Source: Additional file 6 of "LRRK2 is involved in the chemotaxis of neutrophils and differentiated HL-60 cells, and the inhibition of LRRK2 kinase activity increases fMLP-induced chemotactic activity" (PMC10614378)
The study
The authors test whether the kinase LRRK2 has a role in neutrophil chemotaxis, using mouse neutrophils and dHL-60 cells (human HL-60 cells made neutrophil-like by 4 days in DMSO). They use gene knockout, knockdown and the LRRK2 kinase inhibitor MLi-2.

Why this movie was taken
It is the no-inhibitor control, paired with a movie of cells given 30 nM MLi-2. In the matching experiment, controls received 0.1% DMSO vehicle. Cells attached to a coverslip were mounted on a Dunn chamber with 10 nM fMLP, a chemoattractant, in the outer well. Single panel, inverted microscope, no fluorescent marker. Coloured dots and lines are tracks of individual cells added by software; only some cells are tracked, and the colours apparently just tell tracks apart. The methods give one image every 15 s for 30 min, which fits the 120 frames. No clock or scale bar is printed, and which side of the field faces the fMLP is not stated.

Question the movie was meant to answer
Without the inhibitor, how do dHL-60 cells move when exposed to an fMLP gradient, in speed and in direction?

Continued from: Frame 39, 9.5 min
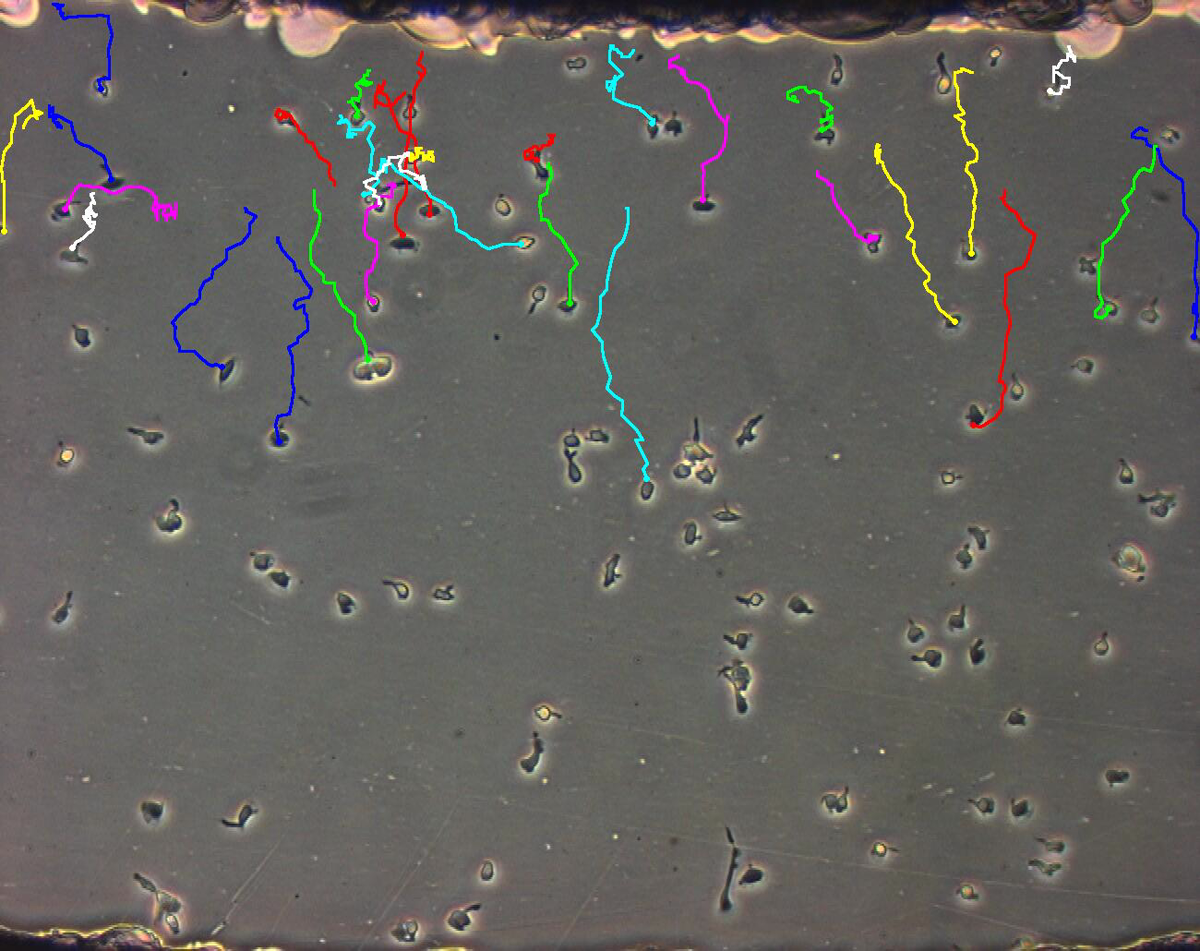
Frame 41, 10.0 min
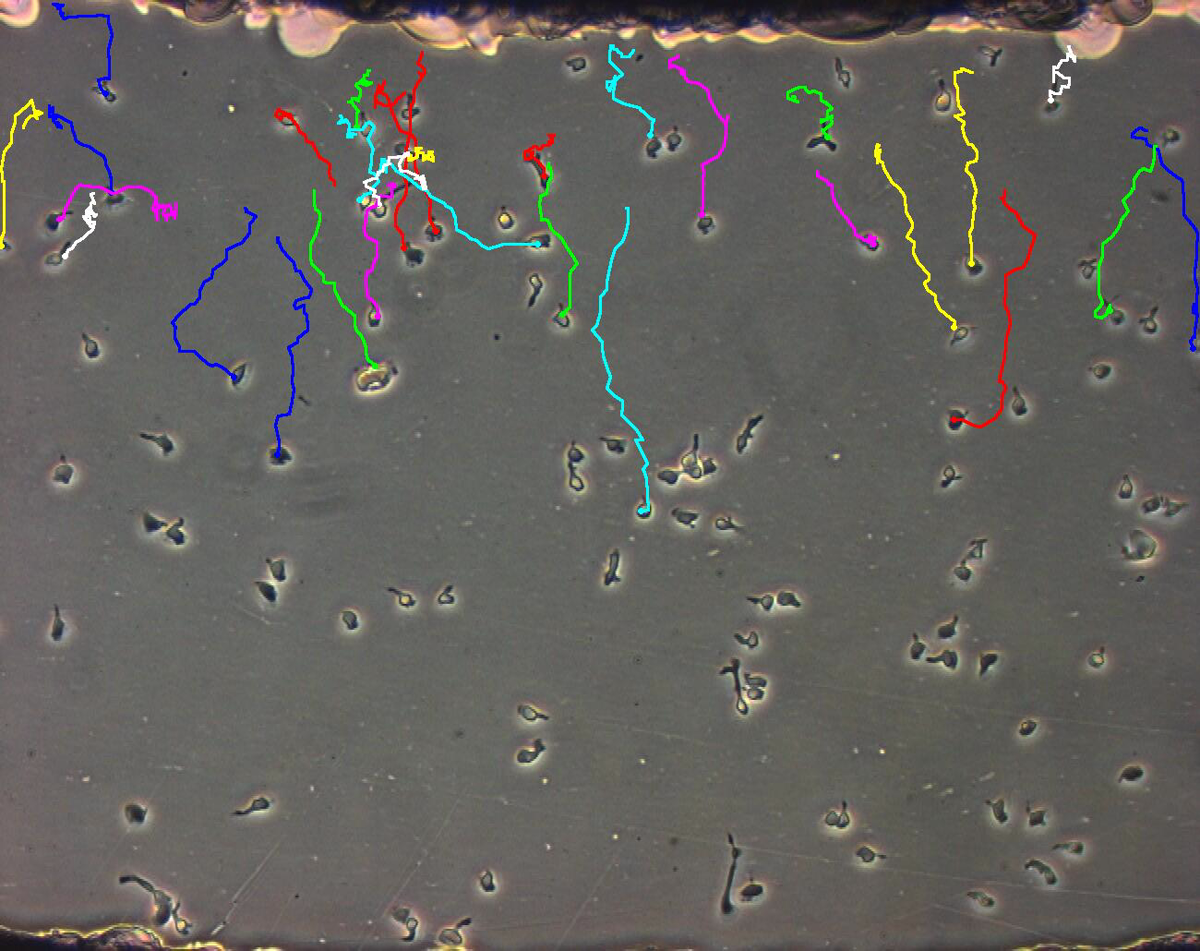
The bias toward the far rim continues, now alternating with changes in front shape. The central runner advances about one body length in 30 s; the kink ending its track reflects marker placement on the cell, not a turn. Several tracked cells that were spread as broad, dark crescents across their direction of travel become rounder while still stepping forward, probably because Rac-driven lamellipods shrink as myosin II draws up the cortex. An untracked phase-bright cell does the reverse, darkening within 15 s as it moves toward the far rim.

Guidance still leaves room for detours. The runner that turned sideways keeps going sideways, as does the former jitterer, so these are sustained deviations, not single misplaced protrusions.

Mid-field contacts are loosening: one cell slides out of the small cluster, and a clumped mass lower down resolves into separate bodies, while two other cells meet. This supports chance encounters over stable aggregation. The rod-like cell shifts slightly forward at both ends.

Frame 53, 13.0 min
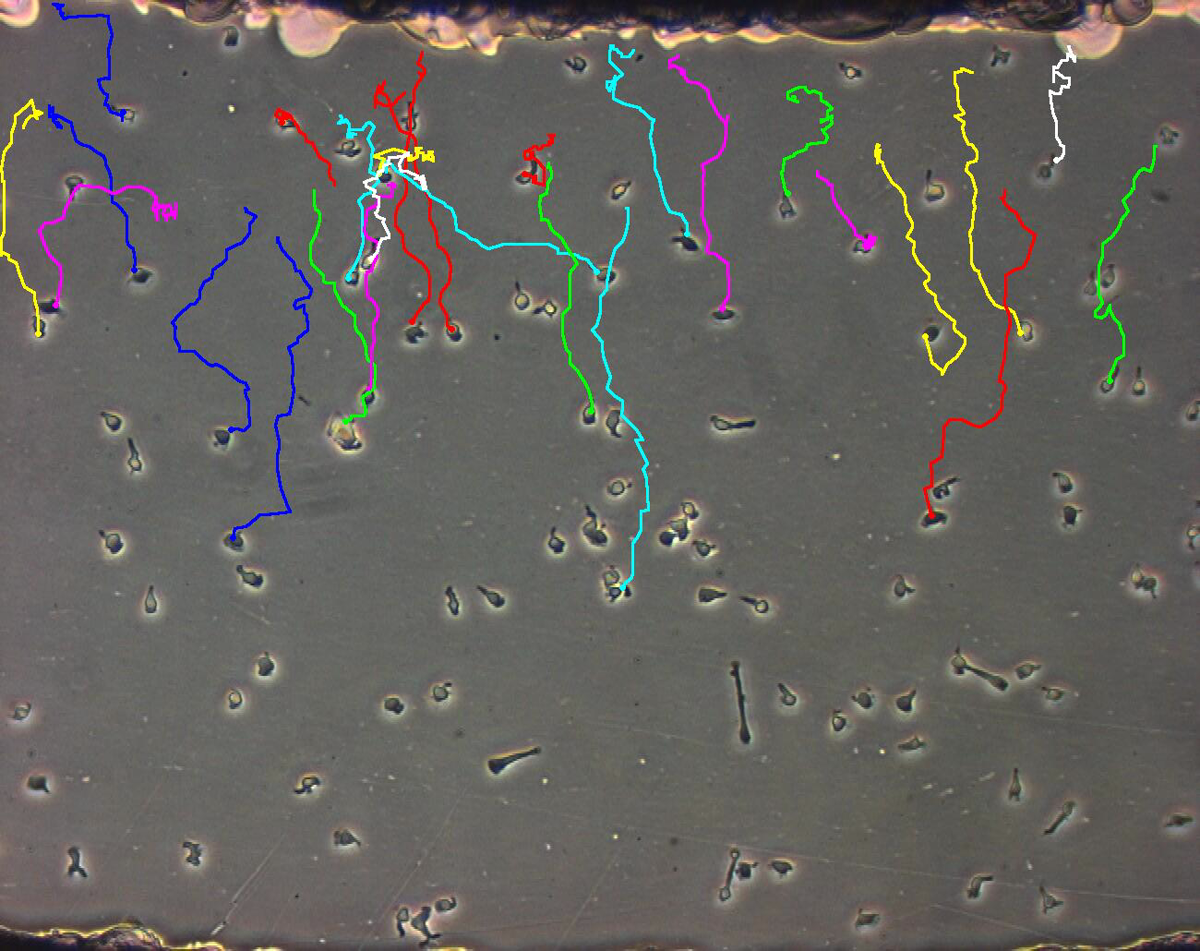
The response to the presumed fMLP gradient is still spreading: several cells that had circled or lingered near the tracked rim now run toward the far rim, including two from the crowded group. Two neighbouring runners go the same way, touch midway, and separate again without losing course, so brief contact need not disrupt guidance.

Steering also self-corrects. The runner that had veered sideways resumes a far-rim path, and the sideways former jitterer finally bends that way, as expected if receptor signalling keeps biasing new protrusions. The bias is not absolute: one long runner makes a U-turn, another goes sideways, and a few cells near the tracked rim still barely move. The central runner slows late, around when it meets another cell, perhaps from contact.

Stretched cells end in different ways. The far-rim rod shortens by giving up its front: its rear end stays where it is while the leading end draws back toward it, so protrusion failed there before the rear let go. A mid-field cell instead lengthens as its front advances from a nearly fixed rear, again suggesting that adhesion there resists myosin II pull.

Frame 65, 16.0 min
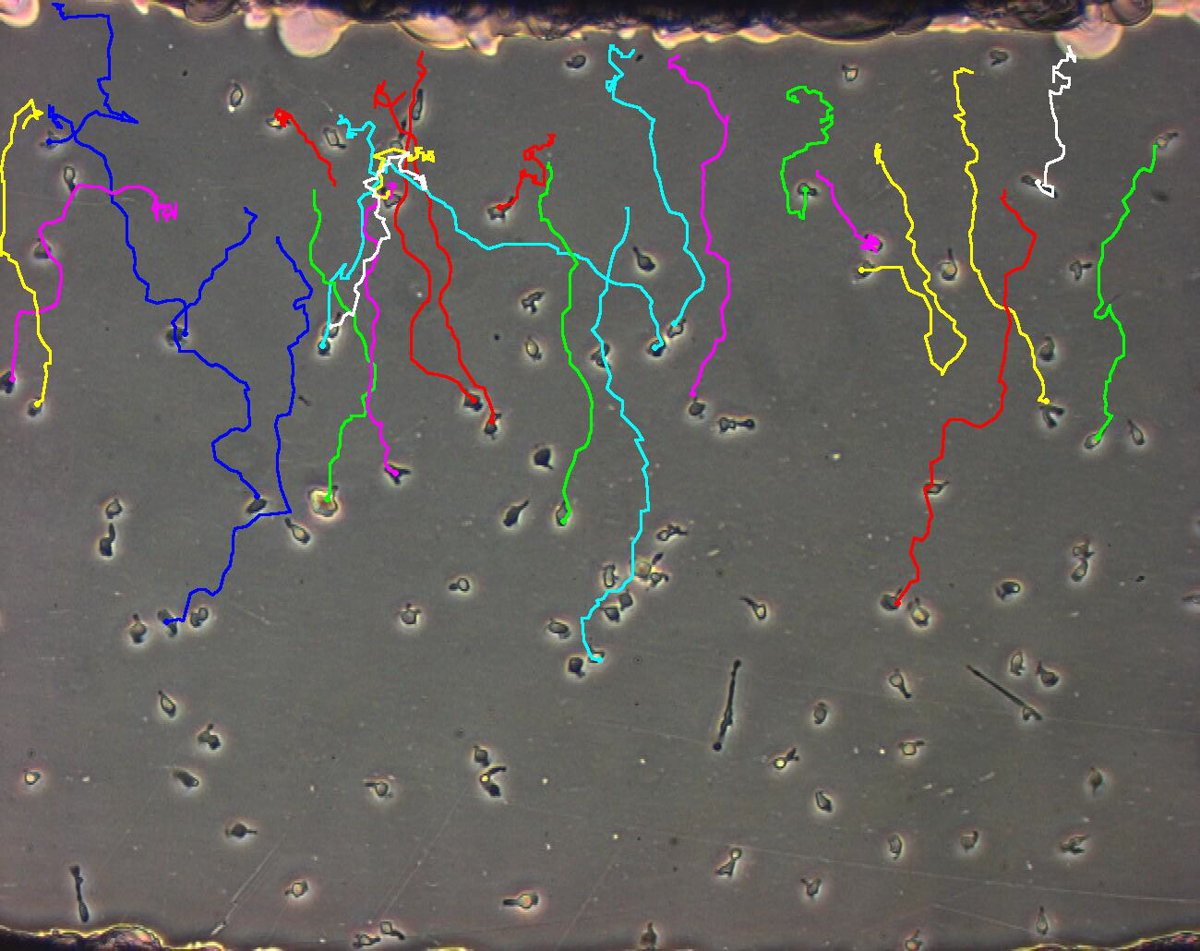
The cells still steer collectively toward the far rim, and crowding deflects rather than stops them. The central runner barely advances at first, sidesteps around its neighbours, then resumes a far-rim course, gaining about three body lengths. This strengthens contact as the cause of its slowing and suggests receptor signalling re-biases its front afterward. Two neighbouring tracked cells converge while still progressing, and untracked mid-field cells also shift that way.

Guidance remains weaker in cells near the tracked rim. One long-lingering cell breaks out only late, another runs several body lengths sideways, and the U-turned cell continues back before veering sideways. Shallow local fMLP differences or variable responsiveness could explain this.

Rear release also varies. One stretched mid-field cell draws into a compact body, probably as myosin II frees its adhesion. Another's front advances from a nearly fixed rear, leaving a thin rod. The longest rod stays stretched, its far end shifting sideways, so protrusion and retraction remain poorly matched in these cells.

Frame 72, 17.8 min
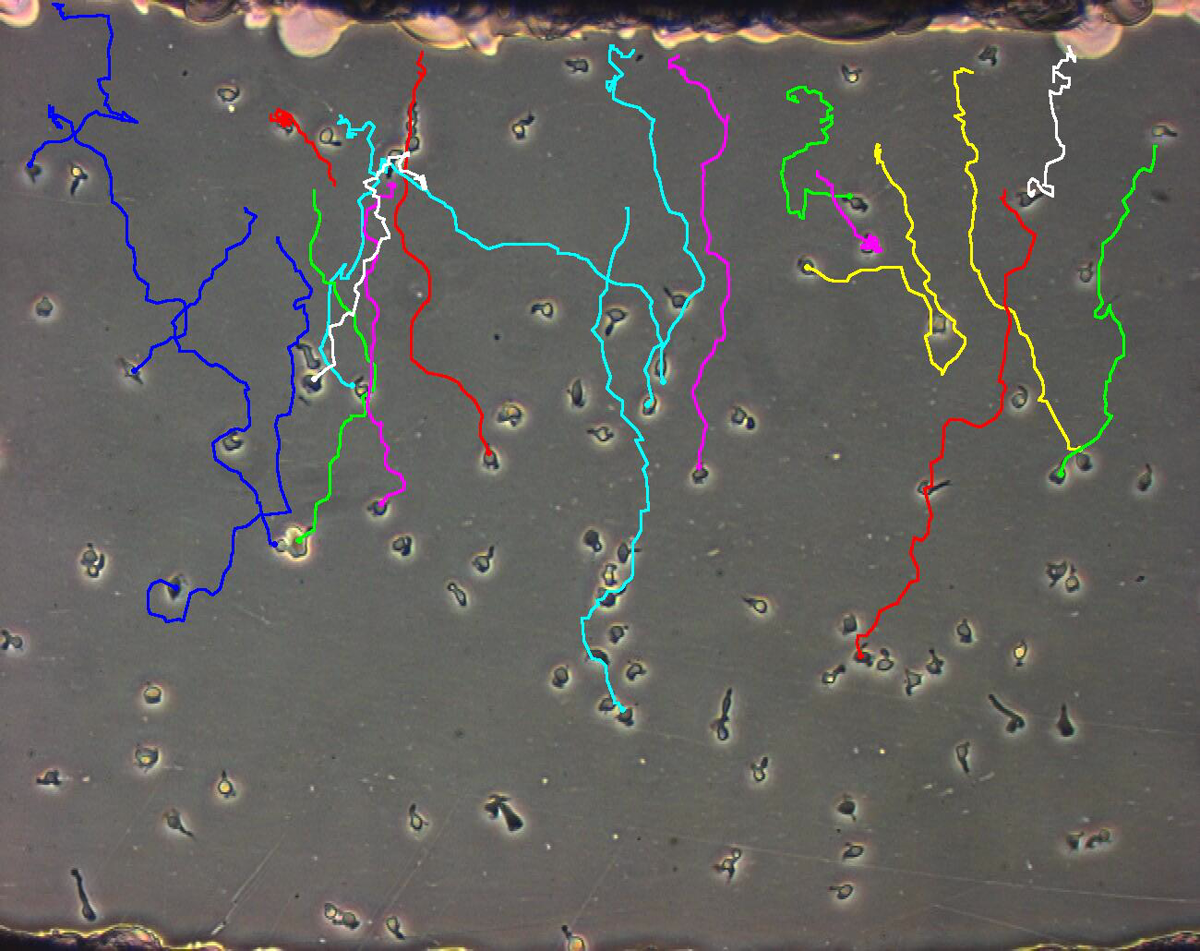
The cells keep advancing toward the far rim, so the presumed fMLP guidance is still working, with individual lapses. The central runner gains about two body lengths and another long runner about three. In the former crowded group, two runners that had shared a route split sideways yet both still gain ground, which suggests that each cell steers its own front. The bias can also fail far along a path: one well-advanced runner curls through a tight loop and heads back. The U-turned cell keeps travelling sideways, as does another near the tracked rim.

Rear release is catching up in the two stretched mid-field cells. Both shorten and thicken, drawing in from their ends rather than gliding forward, so contraction, probably by myosin II, now outweighs protrusion as adhesions let go. The rod beside the far rim barely shifts.

Several tracks vanish together near 17.5 min; this is an overlay change and does not show that those cells stopped or died.

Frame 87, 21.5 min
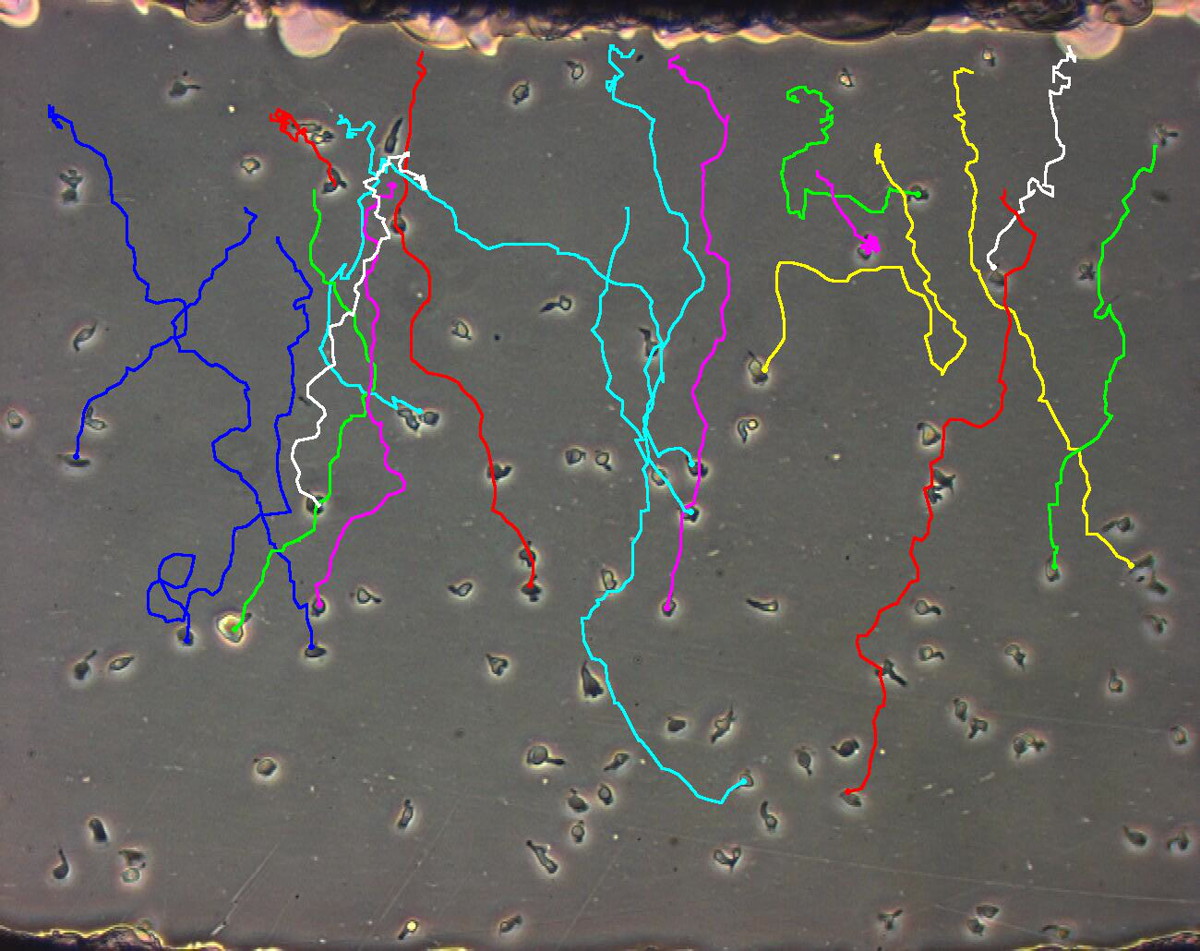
The population keeps climbing the presumed fMLP gradient, and errant cells are being brought back on course. The U-turned cell stops moving sideways, turns and runs several body lengths toward the far rim. The cell that had looped back completes another tight loop, then exits the same way. This fits persistent receptor signalling re-biasing new Rac-driven fronts after steering fails. One long runner gains about five body lengths and most other advanced runners also progress, but the central runner turns sideways and slightly back after about 20 min. Near the tracked rim, one lingerer leaves while another barely moves.

The large, phase-bright tracked cell and a smaller runner stay in contact from about 17.8 min; the smaller one crosses it, emerges on its other side by about 18.8 min and is clear by about 19.3 min. Both keep advancing, so more than a minute of contact need not stop migration.

Rear release can be quick: a cell near the far rim stretches into a rod by 18.5 min and shortens by 19.5 min as it advances, probably through myosin II. The rod beside that rim stays long instead. Its front reaches the rim by about 18.3 min, and its thin rear follows it over the edge, out of view by 21 min.

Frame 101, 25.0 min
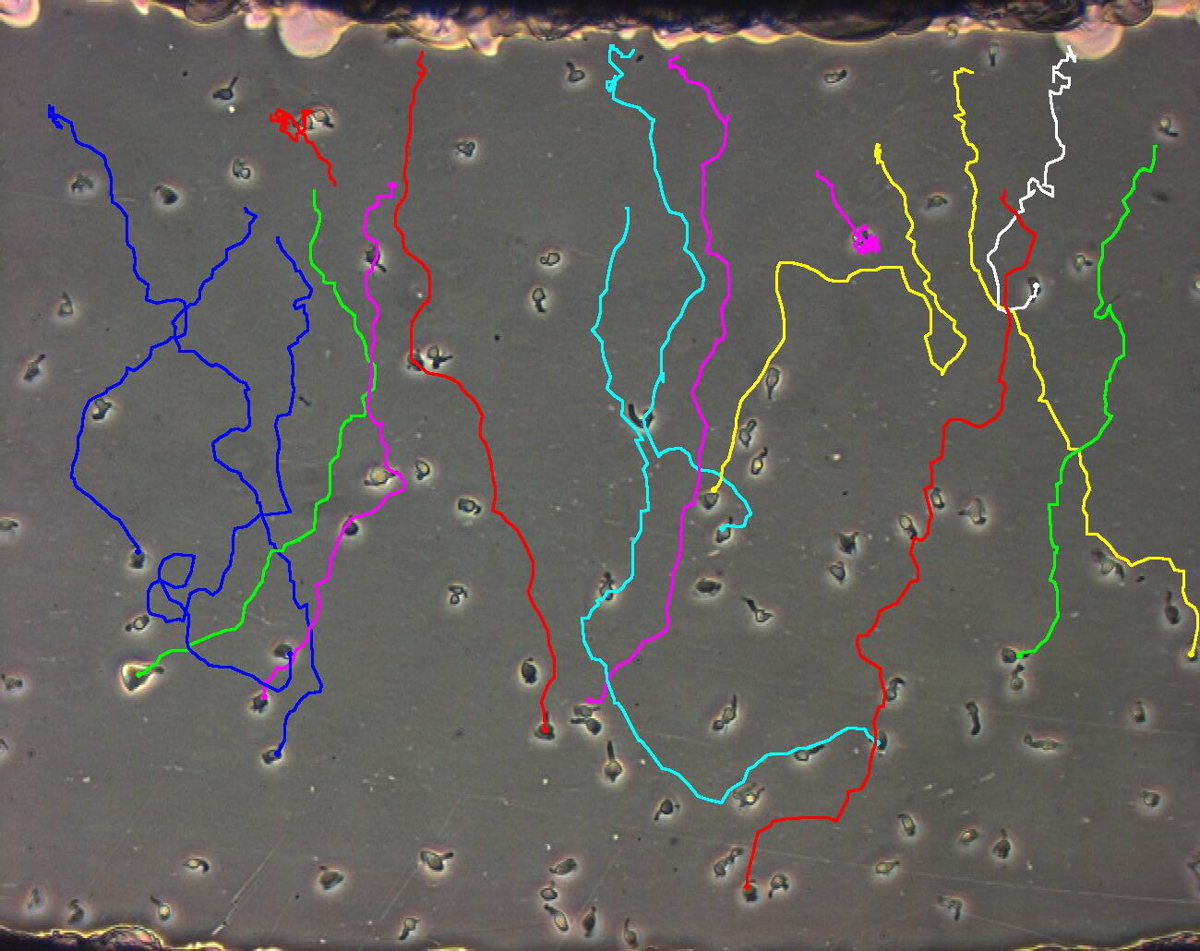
The cells still migrate mainly toward the far rim, but more fronts are slipping off course without stopping. The central runner goes about five body lengths sideways and slightly back, while another runner covers a similar distance almost straight toward that rim. Motility can therefore persist when steering fails. Saturated or desensitized FPR1 near the fMLP source might weaken the cue, but the errors are not confined there: in mid-field, one runner turns sideways and then back by 24.5 min, and another curls around.

Correction also continues. The most advanced runner swings sideways around 23 min, then heads for the rim again, and the formerly U-turned cell holds its recovered course for about five body lengths. The previously looping cell advances, but then veers sideways and hooks back. The large phase-bright cell moves obliquely forward. Two tracked cells near the starting rim still hover, supporting variable responsiveness. Several tracks vanish from the overlay; those cells need not have stopped.

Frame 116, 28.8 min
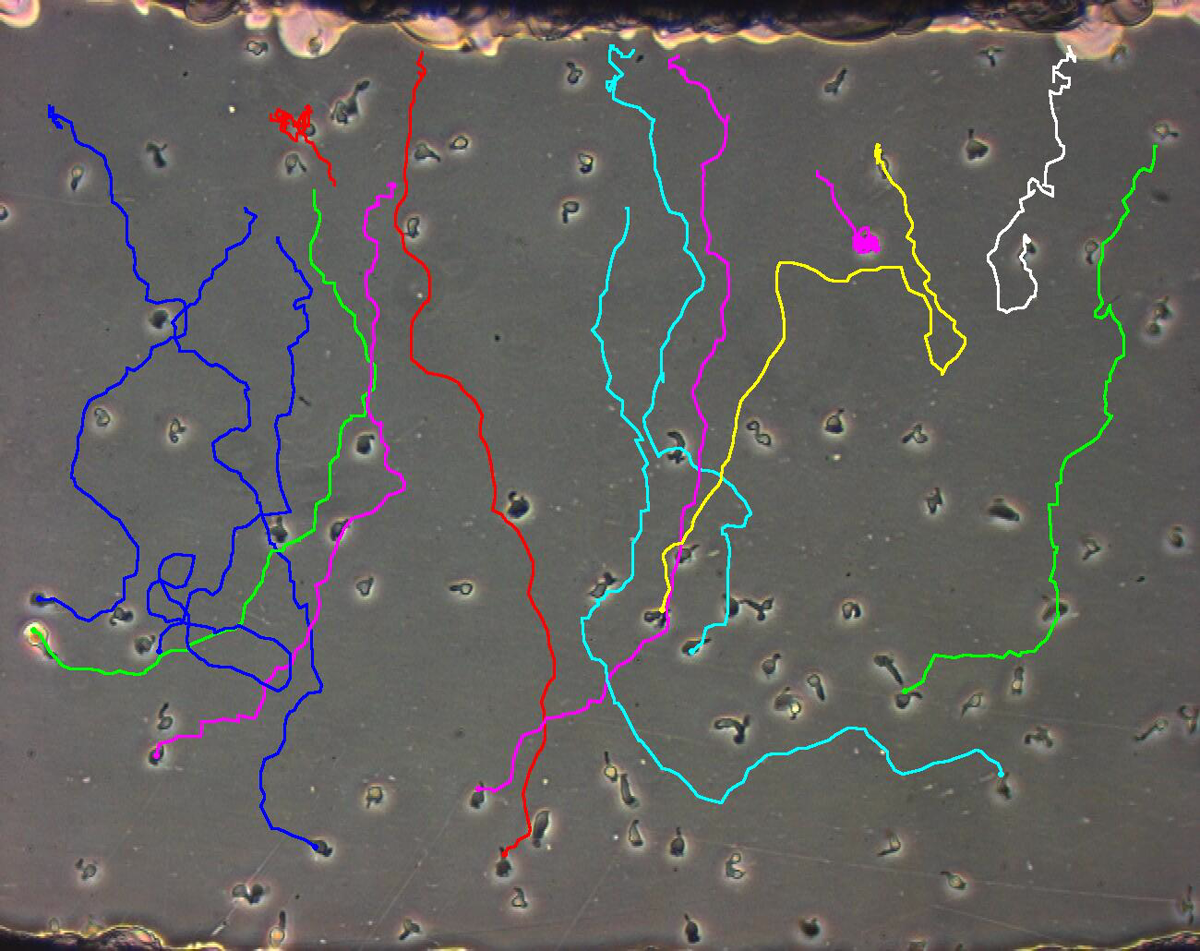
The cells keep their speed to the end of the recording, but steering loosens among those farthest across. One tracked cell reaches the far rim by about 26 min, and a long runner adds about five body lengths toward it. The curled mid-field cell resumes a nearly straight far-rim course, and the formerly U-turned cell also continues that way, so receptor-driven re-biasing still works late.

The central runner still travels mainly sideways, and the large phase-bright cell moves sideways and slightly back. The looping cell retraces its route sideways. Several other detours share one lateral direction, some with forward gain, which might reflect a locally tilted fMLP gradient, but the central runner goes the opposite way, arguing against simple flow. Saturated or desensitized receptors remain a guess.

Near the tracked rim, two cells still hover and another backtracks. Uninhibited dHL-60 cells thus sustain crawling with a clear but imperfect directional bias; only the paired MLi-2 movie can show what LRRK2 contributes.

